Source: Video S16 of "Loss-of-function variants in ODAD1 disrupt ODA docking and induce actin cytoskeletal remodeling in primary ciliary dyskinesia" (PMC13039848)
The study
The authors grow nasal epithelial cells from patients with this inherited disorder of motile cilia as air–liquid interface (ALI) cultures, and examine their cilia and actin cytoskeleton. ODAD1 is a component of the complex that docks outer dynein arms, the motors that drive ciliary beating, on the axoneme.

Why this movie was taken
It is part of a drug test. The culture carries the ODAD1 variant c.705_706insGCAG and received cytochalasin B, an inhibitor of actin polymerization (0.5 µg/mL, basolateral medium, 48 h from Day 12 of differentiation, then removed; analysis at Day 24). A vehicle (DMSO) movie of the same variant is its comparison. One panel, unstained, greyscale, high-speed video microscopy; the methods give DIC optics, a 60× objective, 37 °C and recording at 255 frames per second. Scale bar 20 µm. No clock is printed; the file holds about 500 distinct images among 2000 frames, so many are repeats and playback timing is uncertain. Which patient donated the cells is not stated.

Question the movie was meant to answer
What movement, if any, do the cilia of this variant culture show after cytochalasin B treatment?

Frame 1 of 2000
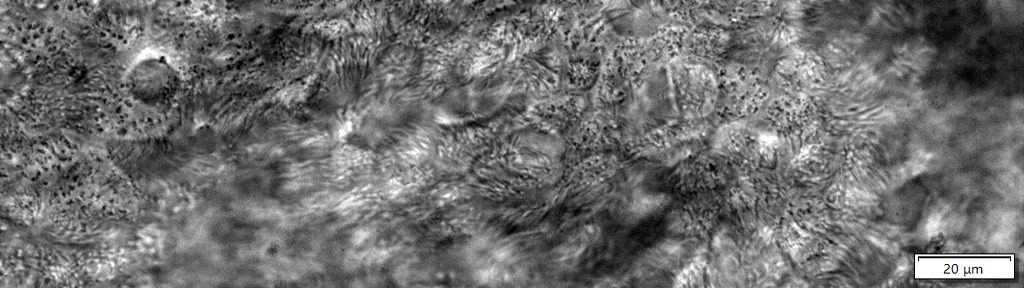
This is the apical face of a nasal epithelium, viewed from above, where multiciliated cells each carry a brush of motile cilia. In a healthy airway, outer dynein arms slide neighbouring microtubule doublets to drive much of the beat. The ODAD docking complex anchors those arms, so losing ODAD1 typically leaves axonemes without them, and cilia still or barely moving. Apical actin matters too: it helps basal bodies dock, space out and align, and in other systems mild actin disruption can promote ciliogenesis. The experiment asks whether a 48-hour cytochalasin B pulse, removed about ten days before filming, leaves any movement in this variant culture. Actin drugs would not be expected to replace a docking protein directly.

The treated culture has clearly made cilia: many cells bear dense tufts of fine, hair-like shafts, some combed in one direction, others splayed or curved around a cell, so alignment looks only local. The dense puncta between tufts are probably cilia seen end-on or their tips, though microvilli or granules are possible. The smooth, rounded body among the ciliated cells could be a bulging or shedding cell, or a mucus droplet. The blurred areas probably lie at another height on an uneven epithelium. Sharp shafts in one brief exposure do not show immotility; later frames must test that.

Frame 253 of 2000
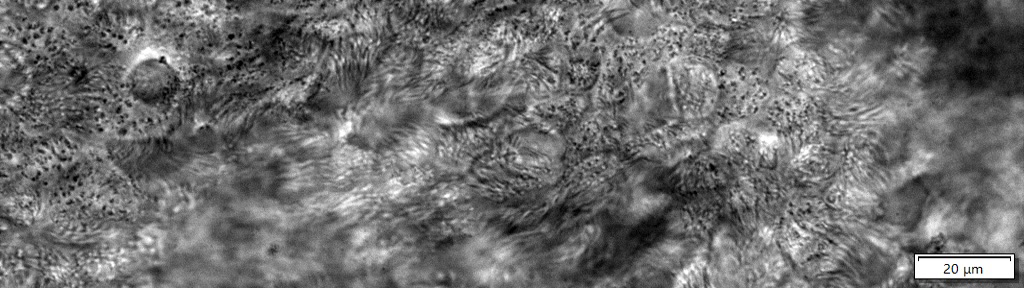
The cilia in focus are not beating over this interval. The same shafts keep the same tilt, curve and spacing within each tuft, and the dense puncta and the rounded body beside them stay in place. In the study's healthy ALI culture, filmed in the same format, nearly the whole surface moves over an equal number of images, with about eight strokes at a typical site, so this recording would readily catch normal beating. Here a rhythmic swing of about 0.2 µm in a single shaft or punctum should show, and none does; smaller twitches could be missed.

This stillness fits axonemes that have grown but lack enough outer-arm force to bend, as expected without ODAD1 docking, although arm loss is not visible here. Inner dynein arms may remain, but they are not producing an obvious stroke in the focused tufts.

At the blurred margin, the soft shading varies no more than over the still, focused tufts, so it gives no sign of beating there. Blur makes that area a weaker test, because small movements of out-of-focus cilia would be smeared out.

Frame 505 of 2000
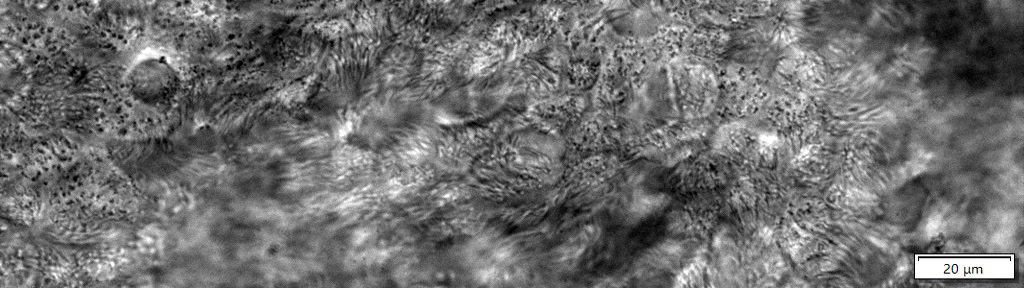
The cilia remain essentially motionless, including in the area where the images differ most. There, the curved shafts at the cell edge and the dense puncta keep their shape and spacing, and the faint shading changes beside them are too small and irregular to count as a stroke. If the distinct images are consecutive camera exposures, this interval spans roughly a quarter of a second, enough for a few beats of healthy nasal cilia, so sampling between beats is an even less likely explanation.

The shafts also do not sway passively, and the rounded body stays put. Cilia are flexible and would probably be rocked by strong flow from beating neighbours, so there is no sign of vigorous beating just out of focus, although thick mucus could damp it.

So far, cytochalasin B has not produced visible motility here. That fits an unrepaired motor-docking defect, but whether the drug changed cilia number or alignment needs the vehicle movie.

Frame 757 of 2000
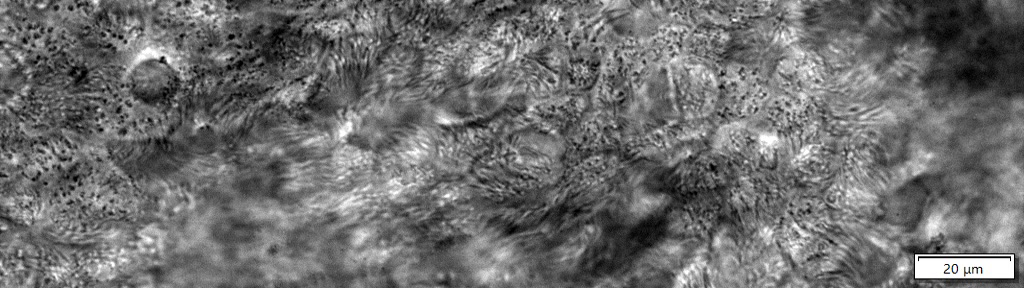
The cilia still do not beat. Beside the rounded body, where the images differ most, a fan of curved shafts converges on a dark clump and keeps its arc and spacing at every sampled moment, while the surrounding puncta neither sweep nor blur. The main difference there is one sudden step in shading near frame 533, spread over tens of micrometres and many cells at once. It leaves the shafts in place and does not recur as a rhythm, so it is probably optical rather than a stroke.

The held curves suggest that these axonemes rest in fixed shapes, set perhaps by their own stiffness, contact with neighbours or sticky mucus, rather than cycling through bends. Missing outer-arm force remains the likeliest cause given the variant. Poor cell health or cilia glued down by mucus could also look like this, and unstained images cannot exclude either, though stillness across so many cells in different orientations makes purely local trapping less likely.

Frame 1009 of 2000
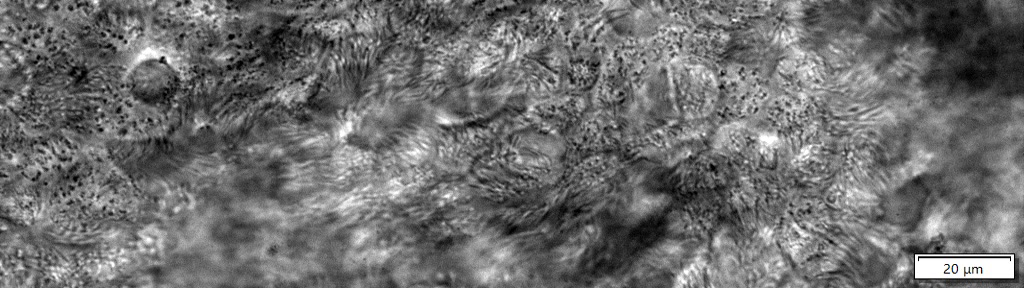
The cilia remain still, and no slow or intermittent beat has appeared. Where the images differ most, a short tuft on a shadowed cell edge and the puncta on the domed cell surfaces beside it keep their positions, with only flicker-sized differences. Over the number of images elapsed by now, a typical site in the study's healthy ALI culture completes about thirty strokes. A beat slowed several-fold should therefore have begun to show, though a single rare twitch later in the record is not excluded.

Nothing is swept across the surface either: the rounded body and most dark specks stay where they were. The exception is one faint speck among slightly defocused shafts in the middle of the epithelium, which has crept about 1.5 µm since the start while its neighbours held still. Such slow, solitary creep fits a loose granule in mucus or inside a cell better than cilia-driven transport. The stillness fits axonemes still lacking effective outer-arm force, with any remaining inner arms unable to sustain a visible beat. The drug's effect on actin or cilia formation cannot be judged from it.

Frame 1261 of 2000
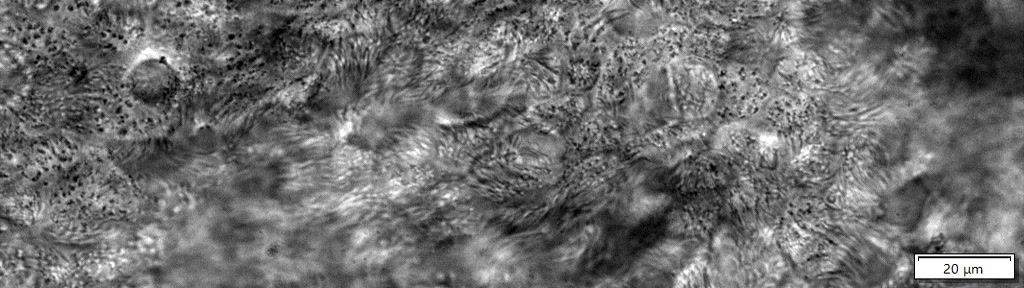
The cilia still do not beat, so the culture looks settled in a static state rather than paused between bouts of activity. The differences are now largest at the blurred margin, around a smooth, dark, angular patch with no resolved cilia, possibly the apex of a non-ciliated secretory cell. Its outline and the small speck on it stay fixed, as do the curved shafts of the ciliated cell beside it.

The difference around this patch is a single sudden step in soft shading near frame 1089. It covers several cells at once, including nearby focused tufts, is complete between one image and the next, and is then held, with no return sweep. Beating cilia would repeat, and creeping mucus would change gradually, so neither explains it well; a small optical or lighting jump is likelier, since the shafts and the speck are not displaced. Weak beating of the most blurred cilia is still not ruled out, but this step is not evidence for it.

The focused cilia therefore still show no recovery of motility, as expected if the docking defect persists.

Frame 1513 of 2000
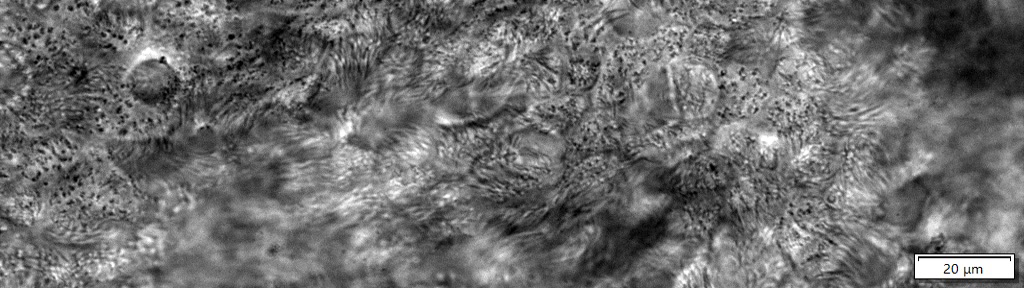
The cilia remain still, and this interval extends that finding to a layer lying slightly out of focus. Between the sharply resolved tufts and the blurred part of the epithelium, a loose fan of long shafts keeps its spread and its convergence point at each sampled moment. The combed tuft and dark puncta above it also hold their positions, with differences no larger than flicker. Stillness is therefore not confined to one focal height, although cilia in the most blurred areas still cannot be assessed.

If the distinct images are consecutive exposures, about one and a half seconds have now passed without a stroke or a travelling wave of bending. Neighbouring tufts point different ways yet are equally quiet, so poor alignment alone would not explain the result: misaligned cilia can still beat. Insufficient axonemal motor force remains the likelier cause, with no visible rescue by the earlier actin treatment.

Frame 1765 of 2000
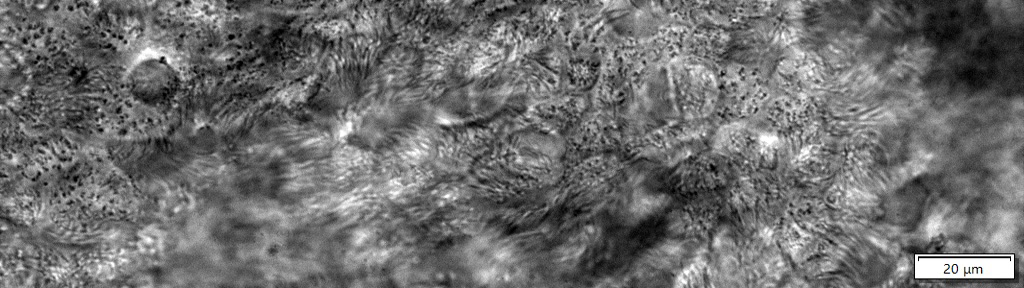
The cilia still show no beat. Around the rounded body, the arched fan, the dense puncta and the short fringe along the edge of a smooth, angular cell below it keep their positions. Near frame 1669 the shading of this whole neighbourhood jumps once between two images and then holds, much as at the blurred margin earlier. No shaft or tip shifts with it, so it is probably optical. If the puncta are ciliary tips, as suggested earlier, they make a sensitive test, because even a stiff, low-amplitude beat moves the tip furthest. None swings by as much as about 0.2 µm, only a few per cent of the length of a typical airway cilium, which argues against a residual twitch as well as a full stroke.

The small granule on the rim of the rounded body does not drift or jiggle either, so it is probably attached or held in mucus, and nothing nearby is pushing it. The likeliest explanation is still that these axonemes lack outer-arm force, and that the earlier cytochalasin B pulse has not restored visible beating in this field.

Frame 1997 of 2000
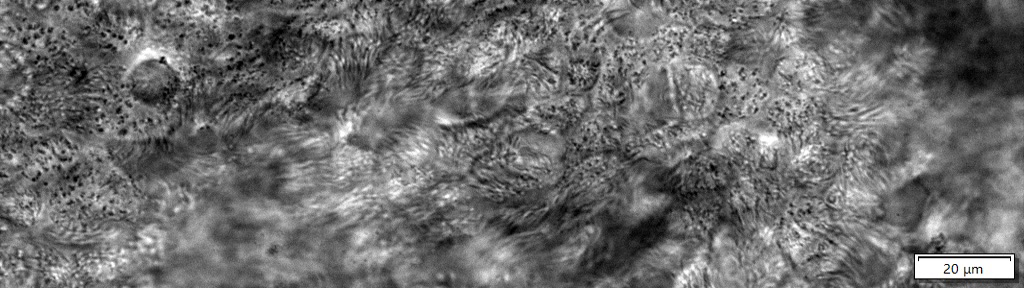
The cilia finish the recording as they began, still: the short fringe on the edge of the smooth, angular cell, the puncta around the rounded body and the smaller dome beside it hold their positions. One isolated event stands out: near frame 1781 a single dark punctum, about a micrometre wide and just below the angular cell, fades within a few images and does not return. It could be a granule, or a ciliary tip leaving focus; it happens once and its neighbours do not move, so it is not a beat.

A typical site in the study's healthy ALI culture makes about sixty-five strokes over the same number of images; here there is none. The culture therefore separates building cilia from powering them. Intraflagellar transport can extend a shaft without outer arms, which probably explains how these cells carry dense tufts that do not beat. An actin drug could plausibly act on the building side, through basal-body docking or spacing, yet leave the motors without their anchor.

In this field, then, cytochalasin B treatment was not followed by visible motility, and the vehicle-treated culture of the same variant is equally still. One field cannot exclude rare beating elsewhere, and still images of single fields cannot settle any effect on cilia number or alignment.

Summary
In motile cilia, outer dynein arms slide neighbouring microtubule doublets to help drive the beat, and the docking complex containing ODAD1 anchors those arms. This ODAD1-variant nasal epithelium has built dense cilia on many cells, but no beating is visible after its earlier cytochalasin B pulse. From frame 1 to frame 1997, focused shafts keep their tilt, curve and spacing, and the puncta, probably ciliary tips, stay fixed. A slightly defocused fan is also still around frame 1513. Over the same number of images, a typical site in the study's healthy ALI culture makes about sixty-five strokes. If all images were taken at 255 per second, that would be faster than usual nasal beating (about 10 Hz in brushed cells, PMC7545929; about 16 Hz in control cultures, PMC8835943), so the record may last longer than two seconds. The rounded body is not carried along; one speck creeps about 2 µm and one punctum vanishes near frame 1781, but neither is rhythmic. Shading jumps once over groups of cells, for example near frames 533, 1089 and 1669, without moving the shafts, and is probably optical. Missing outer-arm force is the likeliest cause, although arms, actin and ODAD1 are not visible. Poor cell health or trapping mucus remain possible.

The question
The cilia that can be resolved show no visible movement after cytochalasin B: neither a stroke nor a residual twitch. Frames 1, 505, 1009, 1513 and 1997 show the same tufts and puncta in the same positions, and no shaft or tip in focus swings rhythmically by as much as about 0.2 µm at any stage. The vehicle movie of the same variant is equally still, so in these two fields the drug neither restored nor removed motility. The movie answers clearly for the focused cilia in this field, but only partly for the culture. Smaller or rarer movements could be missed, the most blurred areas are a weak test, and timing is uncertain. Whether the drug changed cilia number or alignment cannot be told from one field of each. In other reports, loss of ODAD1 leaves mostly immotile cilia, whereas a truncated form can support beating (PMC8835943); this field behaves like the former.

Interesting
1. Neighbouring cilia share a tilt within some tufts, while other tufts point elsewhere. Local order may arise without effective beating, but mucus or crowding could comb shafts too. Confidence is moderate for the pattern, low for the cause. Washing off mucus and mapping basal-foot direction in vehicle and treated cultures would test this.

2. Many shafts hold curved shapes, including arcs around cell edges. Axonemes may rest bent, through residual inner-arm tension or crosslinks, or be held by contact. Confidence is high that the curves persist, low about why. Mucolytic washing, dynein inhibition and ATP reactivation of permeabilised cilia could separate these.

3. Some apical surfaces show mainly dark puncta, others lying shafts. Cilia may stand upright on some cells, or puncta may mark shorter cilia, microvilli or granules at another focal height. Confidence is low. Focal stacks with acetylated tubulin and actin staining, or scanning electron microscopy, would identify them.

